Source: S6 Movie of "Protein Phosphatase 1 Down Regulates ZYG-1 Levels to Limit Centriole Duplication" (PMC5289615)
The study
The authors use C. elegans embryos to ask whether protein phosphatase 1 (PP1) and its conserved regulators, including SDS-22, have a role in centriole duplication. Normally the sperm brings one pair of centrioles into the egg; these separate, duplicate and form the poles of the first mitotic spindle, and duplication is repeated in later cell cycles.

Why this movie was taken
It follows centrosomes live in an embryo with strongly impaired SDS-22 function. The genotype is sds-22(bs9/tm5187), a trans-heterozygote of a missense allele (G224S) and a deletion allele. GFP::SPD-2 (green) marks centrosomes; SPD-2 is a component of both centrioles and the surrounding pericentriolar material. mCherry::histone (red) marks chromatin. Single panel, time-lapse confocal microscopy. The printed clock runs from 00:00:00 to 00:38:00, read as h:min:s (38 min); many stored frames are repeats (about 42 distinct of 134). No scale bar is given.

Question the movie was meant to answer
How do centrosomes behave, and how many does each cell have, through the early divisions of an embryo with reduced SDS-22 function?

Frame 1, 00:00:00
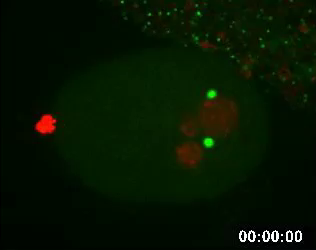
This is a one-cell *C. elegans* embryo preparing for its first mitosis. Normally the egg provides one pronucleus and the sperm provides another, along with a pair of centrioles. Those two centrioles separate, each templates one daughter, and each resulting pair recruits pericentriolar material to form a spindle pole. One duplication per cycle then keeps every cell at two centrosomes. PP1 and its regulator SDS-22 are being tested as part of the control on that count, so the readout is how many SPD-2 foci each cell carries in successive divisions.

At this point the zygote has the expected two centrosomes. They are large, similar in SPD-2 signal and already separated on opposite sides of the largest nucleus, so the sperm centrioles have split and are building pericentriolar material. The centrioles inside each focus cannot be resolved, so their number is unknown. The nuclei lie together in the presumed posterior half, opposite the compact, histone-bright polar body material, which fits pronuclear meeting. Their chromatin is mostly diffuse, so mitosis has not begun. Three nuclear bodies are present instead of two; the extra one probably reflects faulty female meiosis, though its origin predates the movie. The many small SPD-2 foci alongside belong to adjacent, multicellular material, probably an older embryo.

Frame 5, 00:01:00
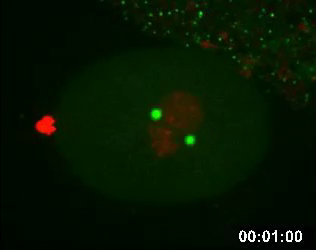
The zygote is centring and rotating its nuclei and centrosomes together, which places the future spindle mid-cell and turns it toward the anterior-posterior axis. In one minute the whole group shifts toward the anterior by nearly a fifth of the embryo's length, to near the middle. The line joining the centrosomes turns from almost crosswise to about 40 degrees off the long axis, so alignment is still incomplete. In wild-type zygotes, dynein pulling on astral microtubules drives this movement. Microtubules are unlabelled here, but the coordinated shift suggests that both centrosomes nucleate working asters despite impaired SDS-22.

The two centrosomes now sit at opposite ends of the boundary between the large nucleus and the two smaller ones, which have drawn together. This fits a sperm pronucleus meeting an egg contribution split in two. Chromatin in the smaller nuclei looks more granular, perhaps early condensation. The centrosome count remains two, with SPD-2 similar in both.

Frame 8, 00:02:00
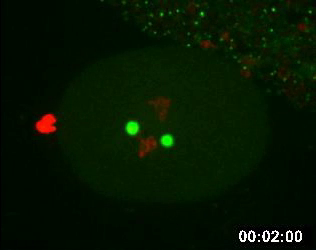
The zygote has entered mitosis. The large round nucleus and its diffuse histone signal are gone, leaving two compact, irregular chromatin masses with a dark background between them. This fits nuclear envelope breakdown, which releases unbound nuclear histone and lets microtubules reach the chromosomes. The two masses probably come from the large nucleus and the joined smaller ones. They lie on opposite sides of the line between the centrosomes: the smaller-nuclei mass is close to it, but the other is well off to the side, so the chromosomes have not yet gathered into one metaphase plate.

Both centrosomes have visibly enlarged and brightened in SPD-2, as expected when pericentriolar material accumulates for mitosis, so this maturation continues with impaired SDS-22. Their axis has turned to about 20 degrees off the long axis, and the pair has moved a further tenth of the embryo's length anteriorly, slightly past the middle. The count is still two, enough for a bipolar spindle.

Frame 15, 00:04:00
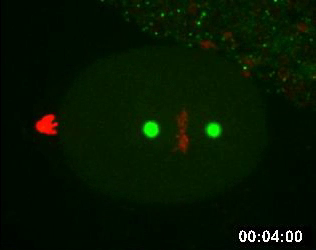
The zygote has built a bipolar metaphase spindle and aligned it with the anterior-posterior axis. By 3 minutes the two chromatin masses have moved between the centrosomes, with small pieces bridging them, and by 4 minutes they form one narrow plate midway between the poles. Both sets of chromosomes were therefore probably captured by microtubules from both poles, although one small projection still leaves the plate edge. Chromatids have not visibly separated, so anaphase has not begun.

Most of the alignment comes in the second minute, when the pole axis turns from about 17 degrees to nearly parallel with the long axis. The whole spindle also moves posteriorly by about 13% of embryo length, reversing its earlier anterior drift. In wild-type zygotes, stronger cortical dynein pulling at the posterior, set by PAR polarity, causes this displacement and prepares an unequal division; that polarity probably still works here.

The poles are farther apart, but the count stays at two large SPD-2 centrosomes.

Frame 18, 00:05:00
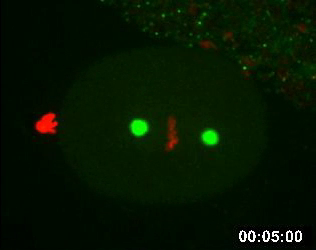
The zygote is still in metaphase, holding its sister chromatids together while the spindle lengthens under tension. The poles move about 15% farther apart, yet the histone signal remains a single plate. The plate is shorter and tighter, and its stray edge projection is nearly gone, so the last chromosomes have probably congressed. Nuclear envelope breakdown was 3-4 minutes ago, too close to wild-type timing to call a delay.

Most of the lengthening comes from the anterior centrosome, which moves anteriorly; the posterior one mainly swings sideways, tilting the axis by about 8 degrees. The spindle centre shifts anteriorly by about 4% of embryo length, to just posterior of mid-embryo. Unequal cortical pulling on astral microtubules could do this, and the swing may be early rocking, but one step cannot show oscillation. This partial reversal weakens my earlier inference that polarity was driving posterior displacement.

Both centrosomes have grown slightly in SPD-2 and remain two single foci.

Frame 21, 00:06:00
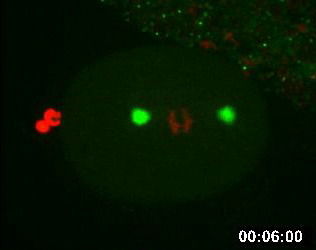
The zygote has entered anaphase: cohesion between the sister chromatids has been lost, and the single plate has become two sets. The gap between the sets, about 7% of embryo length, nearly equals the extra distance between the poles, while each set stays about as far from its own pole as before. Spindle elongation (anaphase B) therefore accounts for most of the separation, as is known in wild-type zygotes. Faint histone signal still links the sets at one edge, perhaps late-separating chromatids.

The posterior centrosome does most of the elongating, moving posteriorly by about 8% of embryo length and swinging sideways further than the anterior one. This reverses the earlier tilt, which fits spindle rocking. The spindle centre is again displaced posteriorly, restoring support for stronger posterior cortical pulling.

Both centrosomes have lost their smooth round outline, and the posterior one is dimmer in SPD-2. Cortical pulling may be starting to deform and strip pericentriolar material, although defocus could contribute. The count remains two, one per future daughter.

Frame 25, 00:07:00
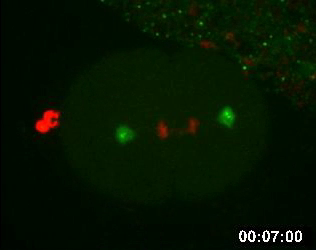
The zygote is in late anaphase and has begun cytokinesis: shallow furrows indent opposite sides just posterior of mid-embryo, between the separating chromosome sets. The gap between those sets doubles to about 15% of embryo length, matched mostly by the poles moving apart, so anaphase B still dominates. A thin histone-positive strand spans the gap, strengthening the case for late-separating chromatids or a chromatin bridge.

This time the anterior centrosome moves outward and swings sideways, while the posterior one hardly moves. The spindle centre therefore shifts back anteriorly by about 4% of embryo length, but it stays at about 56% of the way from the anterior end and the furrow starts at about the same level. The posterior offset thus persists, and the zygote is still set up to make a larger anterior and a smaller posterior daughter, as in wild type.

SPD-2 has dimmed at both poles, as pericentriolar material probably disassembles on mitotic exit. Small bright puncta now stand out, apparently two in the posterior centrosome and one clearly in the anterior. These are probably centrioles; two per pole would be expected after normal duplication, but a second anterior one could be overlapping or out of focus.

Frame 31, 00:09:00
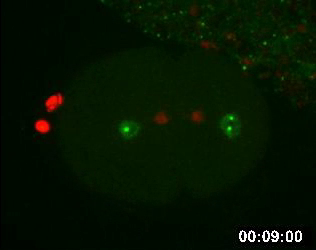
The zygote is leaving mitosis: chromosome separation finishes while the mitotic centrosomes come apart. The chromosome sets reach a gap of about 19% of embryo length by 8 minutes, then ease to about 17% as the poles draw closer, so spindle elongation has ended. The histone bridge thins until it is barely visible, and the sets become rounder, dimmer and displaced from the line between the poles, probably as chromatin decondenses and the spindle loosens.

SPD-2 fades into hollow, patchy shells around the centrioles, consistent with pericentriolar material disassembling under microtubule pulling. The posterior pair separates across the spindle axis to about 5% of embryo length, which fits disengagement to form the next cell's two centrosomes. The anterior shell still shows one bright focus; overlap in depth, delayed separation or failed duplication could explain it.

The furrows deepen but remain shallow. They lie about 58% of the way from the anterior end, close to the share of embryo length that AB takes in control embryos (about 57%, PMC12714725), so the asymmetry of the division looks normal.

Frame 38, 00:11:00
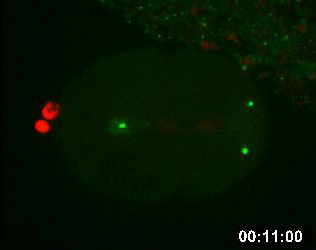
The zygote is finishing mitotic exit: each posterior centriole now leads its own centrosome, while the anterior pair is only beginning to part. The posterior foci spread across the axis from about 5% to 12%, then 22% of embryo length, and the SPD-2 shell between them is stretched, torn and then lost. This supports pulling forces dispersing the old pericentriolar material, probably by cortical dynein: in other embryos such pulling is about 1.5 times stronger at the posterior, where the material deforms across the short axis as it disassembles (PMC5829501).

The anterior focus is still single at 10 minutes, but at 11 minutes it looks elongated and two-lobed inside its fading shell. Two centrioles are therefore probably present, which makes failed duplication at this pole less likely and delayed separation or earlier overlap more likely.

The histone signal becomes fainter and broader in both sets, fitting decondensation in re-forming nuclei. The furrows have not deepened since 8 minutes, but neither marker labels membrane, so the movie cannot show whether cytokinesis has finished. The outline of a wild-type embryo from the same study is similarly shallow-notched at this stage, where closely pressed daughters can hide their boundary.

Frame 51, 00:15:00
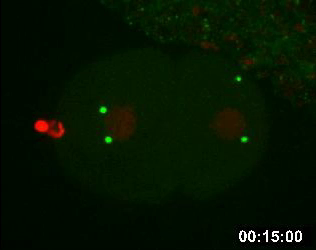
Each daughter half now has a nucleus and two centrosomes, so the first division has passed on the normal count. The anterior SPD-2 focus looks single at 12 and 13 minutes, gains a dim partner at 14, and by 15 is an equally bright pair about 14% of embryo length apart. The partner probably came into focus as the pair separated, which argues strongly against failed duplication at this pole. Whether these four centrosomes duplicate in turn remains untested.

Both nuclei swell and round up as their chromatin decondenses, then travel outward. The anterior one leads, and nuclear spacing rises from about 22% to 50% of embryo length between 13 and 15 minutes. Dynein at the nuclear envelope, linked through ZYG-12, probably draws nuclei and centrosomes together. One posterior centrosome still lies near the cortex, away from its nucleus.

The notches stay just posterior of mid-embryo between the two nuclei, marking the boundary between the daughters, though completion of cytokinesis is not visible without a membrane marker.

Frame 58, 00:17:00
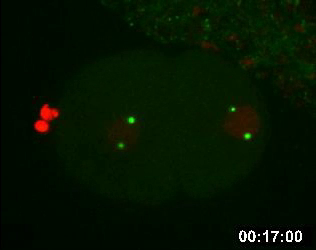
Both daughters are still in interphase, gathering their centrosomes onto their nuclei in preparation for the next spindles. In the posterior half, the stray cortical centrosome and its nucleus approach each other, mostly within the first minute, and the centrosome ends at the nuclear edge. This supports the idea that dynein on the nuclear envelope reels the two together, and it resolves the worry that this centrosome would be lost. The nucleus lies between its two centrosomes, whose axis tilts by about 15 degrees toward the long axis by 17 minutes. That may be the start of the rotation known in wild-type P1, but one step cannot show it.

The anterior centrosomes began on the outer side of their nucleus. One now sits on the side facing mid-embryo, so the pair is probably moving to opposite sides. Its partner and the nucleus dim together, probably through defocus.

Chromatin remains diffuse, and each nucleus still has two SPD-2 foci. This shows separation, not new duplication, which probably occurs now but cannot be resolved.

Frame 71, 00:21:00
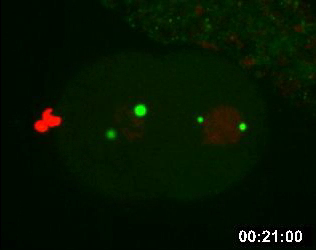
The anterior daughter, AB, is entering mitosis ahead of its posterior sister, P1, which is turning its nucleus and centrosomes for a lengthwise division. AB's chromatin breaks into faint patches by 21 minutes, probably condensing chromosomes. Its mid-embryo-facing centrosome nearly doubles in SPD-2 diameter, and its dimmer, probably defocused partner also grows, as expected when pericentriolar material accumulates. P1's chromatin stays mostly diffuse and its centrosomes small. AB leads in wild type too, so this asymmetry supports working PAR polarity.

P1's centrosome axis turns from about 60 to 10 degrees off the embryo's long axis, mostly by 19 minutes, confirming the suspected rotation. Its nucleus also moves about 9% of embryo length anteriorly, with one centrosome leading. In wild type, dynein pulling microtubules toward the cell contact drives this; the same force probably acts here.

Each cell still has two centrosomes. Their SPD-2 growth shows maturation, not whether the centrioles inside have duplicated.

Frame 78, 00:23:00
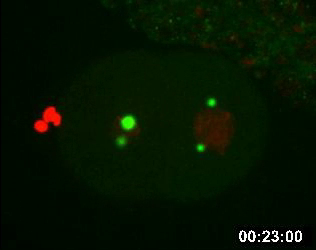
AB appears to have moved into prometaphase or metaphase while P1 remains in prophase, so the two cells keep their normal order. AB's histone patches gather into a small mass between its centrosomes by 22 minutes, and the diffuse nuclear signal is gone, which fits nuclear envelope breakdown. The projected distance between its poles then halves to about 10% of embryo length, with chromatin partly beneath the brighter pole. The spindle has probably tilted in depth, which also suits the blurred second pole; true shortening is possible but less likely.

P1 loses the lengthwise alignment I treated as settled. Its centrosome axis swings through about 85 degrees in two minutes, ending nearly crosswise, mainly because the posterior centrosome travels anteriorly. Rolling about the long axis could not cause this. A crosswise P1 pair is not itself a defect: in a wild-type embryo from the same study, P1's centrosomes also lie nearly crosswise while AB condenses its chromosomes and are still about 50 degrees off the long axis at AB metaphase. The early alignment was therefore probably a passing rocking of the nucleus rather than the final rotation, and the swing does not by itself suggest weak anchoring at the AB contact.

P1's centrosomes enlarge slightly. Each cell still has two, leaving duplication untested.

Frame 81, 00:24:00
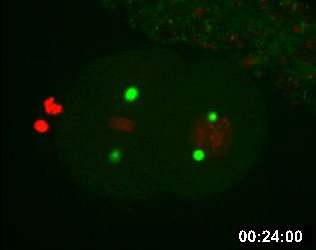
AB has assembled a bipolar metaphase spindle, its chromosomes gathered in one short bar midway between the centrosomes and across the line joining them. The projected pole distance triples to about 30% of embryo length in one minute. Such a rapid recovery supports my view that the spindle was tilted in depth rather than truly short. It lies about 75 degrees off the long axis, close to the transverse AB division of wild type. One pole remains dimmer in SPD-2, perhaps because it is still out of focus.

P1 has advanced through prophase. Its histone signal has broken into bright patches inside a still rounded nucleus, so chromosomes are condensing, and its centrosomes are accumulating SPD-2, one more than the other. Their axis is still about 70 degrees off the long axis, so the lost lengthwise alignment has barely been recovered.

Both cells have two centrosomes. AB's poles show that its inherited centrosomes can organise a spindle; whether each holds one centriole or two should emerge when they separate after mitosis.

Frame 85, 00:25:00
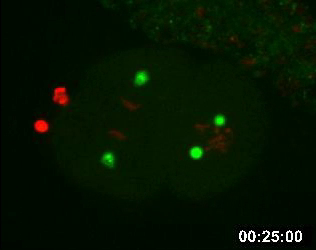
AB has entered anaphase: its single plate has become two chromosome sets about 15% of embryo length apart, with no visible histone bridge. The poles spread from about 30% to 41% of embryo length, and each set ends only slightly nearer its pole, so spindle elongation again does most of the separating. AB's centrosomes have become uneven, with bright specks in a patchier SPD-2 cloud, as pericentriolar material probably begins to disperse. The specks are not yet distinct enough to count as centrioles. AB's formerly dim pole now matches its partner, which supports defocus.

P1 has probably just broken down its nuclear envelope: the rounded histone haze is gone, leaving condensed chromosomes, mostly on the posterior side of the pole axis with a small group anterior to it. This is prometaphase, about three minutes behind AB and close to the wild-type lag. The axis turns to about 55 degrees off lengthwise, so alignment is resuming. Both cells still have two centrosomes.

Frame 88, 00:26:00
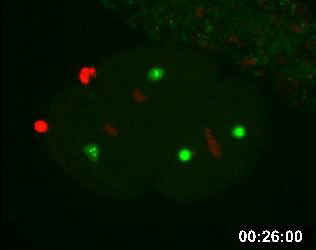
AB's anterior-side pole now gives the first sign of too many centrioles. As its SPD-2 cloud fades in late anaphase, at least three compact bright puncta stand out where normal duplication would leave two. Extra rounds of duplication with impaired SDS-22 could cause this, but SPD-2-rich fragments of pericentriolar material could look similar, so the test is whether each becomes a separate centrosome. AB's other pole shows only one elongated bright core.

AB's poles spread to about 47% of embryo length and its chromosome sets to about 20%, so spindle elongation continues. The spindle swings about 17 degrees toward the long axis, as in wild type, where the eggshell constrains the lengthening AB. A polar body slides posteriorly along AB, perhaps carried by its surface.

P1 has reached metaphase: its chromosomes form one plate midway between the poles. A very faint histone signal beside the anterior pole is too near background to count as an unaligned chromosome. P1's axis is now about 23 degrees off lengthwise, much as in a wild-type P1 at metaphase from the same study, so alignment has recovered.

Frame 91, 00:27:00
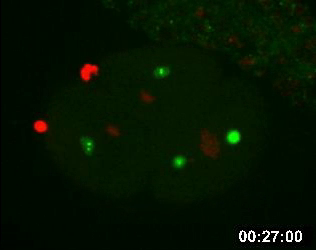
AB is finishing anaphase and taking apart its mitotic centrosomes, which makes the centriole count easier to read but not yet certain. Pole and chromosome-set spacing barely increase, so spindle elongation is nearly over, and SPD-2 fades into hollow, patchy shells as pericentriolar material probably disassembles. The anterior-side shell now shows two clear puncta, with at most a faint third. This weakens my hint of overduplication there, although another centriole could have moved out of focus. The other pole keeps one elongated core, which could be two closely paired centrioles.

P1's compact plate has become a broad, dimmer chromatin patch nearer the posterior pole. Pole spacing is almost unchanged and no second set is visible, so clear anaphase has not begun. The plate is probably seen obliquely because the spindle tilted in depth, which would also dim the anterior centrosome; the first loosening of chromatids is an alternative.

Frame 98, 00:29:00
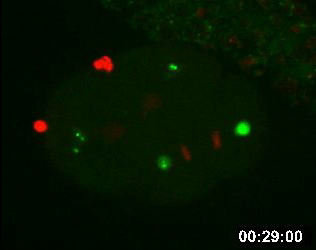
The AB daughter receiving the anterior-side pole probably inherits three centrioles instead of two. As the SPD-2 shell there breaks up, three puncta are clear at 28 minutes and persist at 29, one now about 7% of embryo length from the brightest. My earlier weakening of overduplication there looks wrong; the third punctum was probably out of focus. One centriole may have templated two daughters, or duplicated again, though the dimmest punctum could still be a pericentriolar fragment. AB's other pole resolves into just two close, barely separated puncta; another could be hidden by overlap, so whether it is also in excess stays open. AB's chromatin fades and broadens, fitting decondensation in re-forming nuclei.

P1 enters anaphase by 28 minutes, about three minutes after AB. Two narrow chromosome sets reach a gap of about 15% of embryo length, while pole spacing grows from about 28% to 40%, so spindle elongation does most of the work. P1's anterior centrosome loses SPD-2, revealing probably two puncta, while the posterior stays compact and bright.

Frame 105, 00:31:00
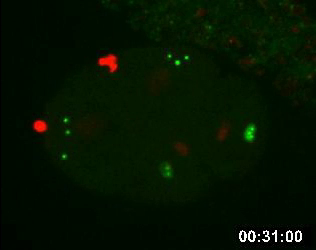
Both AB daughters now carry three centrioles each, so AB over-duplicated at both of its poles and made about six centrioles instead of four. At the pole where two close puncta were visible, one lengthens at 30 minutes and splits by 31, leaving three separate foci. In the anterior daughter the three foci spread from about 7% to 17% of embryo length. All six stay compact and similar in SPD-2 after the old shells vanish, which argues strongly against pericentriolar fragments. Each mother centriole probably produced two daughters, at once or in succession; in another C. elegans mutant with extra centrioles, the extras likewise become visible only when mother and daughter normally separate (PMC9009770). Weak PP1 restraint is a plausible cause, since SDS-22 loss lowers the PP1 subunits GSP-1 and GSP-2 in other experiments (PMC12714725), but PP1 is not reported here. The first division gave normal counts, so the excess arose in the second cycle.

P1 is in late anaphase, its chromosome sets about 20% of embryo length apart and fading. Its posterior centrosome flattens across the spindle axis, revealing at least three puncta; its anterior one shows at least two. P1 has probably over-duplicated too.

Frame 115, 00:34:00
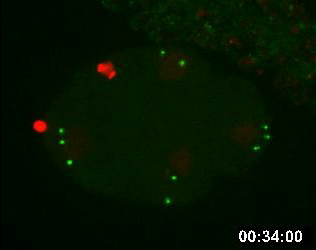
P1's posterior daughter, P2, now has at least three centrosomes, so over-duplication in the second cycle was not confined to AB. The SPD-2 shell at its pole stretches across the spindle axis and breaks apart, leaving three puncta by 33 minutes that spread to about 10% of embryo length by 34. One is elongated and may be two close centrioles, giving four. The sister, EMS, shows only two, separating from about 5% to 10% in the last minute. P1 therefore probably exceeded the normal count at one pole, although a hidden centriole in EMS remains possible; partial SDS-22 loss may make excess duplication variable.

The anterior AB daughter keeps three foci. ABp shows three until 33 minutes, then two, probably because two overlap or one left focus.

All four nuclei swell as chromatin decondenses and move toward their centrosomes, as after the first division, probably drawn by nuclear-envelope dynein. Extra centrosomes thus seem to engage this machinery, and could make the next spindles multipolar if they mature.

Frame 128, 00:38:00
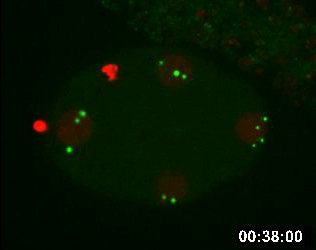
The extra centrioles have become lasting centrosomes, leaving the four cells with about 12 instead of the normal 8. P2's elongated focus resolves into two by 35 minutes, so P2 has four, and all persist to 38 minutes. ABa keeps three. ABp's third reappears at 35 minutes and remains, so its loss was overlap or defocus. EMS still has two, which makes a hidden extra less likely. Four at one pole could arise if one mother centriole templated three daughters, three if it templated two; repeated duplication by both mother and daughter is an alternative, and the movie cannot show this lineage.

The nuclei draw close to their centrosomes; EMS's moves outward by about 12% of embryo length. In ABa and ABp some foci enlarge in SPD-2, most clearly one in ABp, while P2's stay small, so the AB daughters are probably maturing first. Chromatin stays diffuse, so no spindle forms. ABa's foci repeatedly pair and part, so clustering into two poles is unproven, and multipolar division remains untested.

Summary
Each centriole should template one daughter per cycle, so every cell enters mitosis with two centrosomes. With SDS-22 impaired, this zygote began with two (0 min), centred them with its nuclei (1-2), built an aligned bipolar spindle (4) and entered anaphase by 6 min. As pericentriolar SPD-2 dispersed, probably helped by microtubule pulling, two centrioles separated at each pole, giving AB and P1 two centrosomes each by 15 min. Both cells matured these into bipolar spindles, AB entering anaphase by 25 min and P1 by 28.

The count failed on exit from this second mitosis. Three foci emerged at each AB pole by 31 min, and at least three at P1's posterior pole (31-33). They outlasted the SPD-2 shells, spread apart and accompanied the re-forming nuclei. By 38 min ABa had three, ABp three, P2 four and EMS two: 12 instead of 8. Excess duplication therefore probably occurred in the second cycle, while maturation, spindle assembly and chromosome separation still largely worked.

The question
The movie answers the counting question clearly for this embryo. Cells have two centrosomes through the first division (0, 6 and 17 min) and two spindle poles each in the second (26), then three of four daughters have too many (31-38). The 38-minute frame is the strongest evidence.

It answers the mechanism only partly. Persistent, separating foci favour real centrioles over fragments, but SPD-2 also marks pericentriolar material and the duplication events are unresolved. Linking the excess to SDS-22 needs control embryos. A role for PP1 is not tested here, although SDS-22 loss lowers the PP1 subunits GSP-1 and GSP-2 elsewhere (PMC12714725), and the study's S5 movie reports extra centrosomes when both are depleted. The movie ends before any multipolar division; S7, from the same genotype, is described as showing extra centrosomes recruiting pericentriolar material and joining later spindles.

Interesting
1. The zygote starts with three nuclear bodies, and a histone strand lingers in first anaphase (6-9 min). Egg chromosomes may have missegregated in meiosis; the study's S4 movie reports anaphase bridges when both PP1 subunits are depleted. The extra body is clear; its origin is a guess. Film meiosis with histone and tubulin markers.

2. P1's two poles give unequal counts, four in P2 and two in EMS. Their centrosomes may differ in age or in duplication factors such as the kinase ZYG-1, or partial SDS-22 loss may act by chance. I am fairly sure of the counts, but not the cause. Count many embryos, mark old centrioles, and measure ZYG-1 at each pole.

3. P1's centrosomes align lengthwise by 21 min, swing nearly crosswise by 23, then turn to about 23 degrees off lengthwise by 26. The late turn looks normal: in the study's wild-type movie P1's pair is nearly crosswise before AB metaphase and about 20 degrees off at P1 metaphase. The unusual part is the early, transient alignment, which may be nuclear rocking. One embryo of each kind cannot show it is abnormal. Compare more embryos, imaging microtubules and cortical dynein.

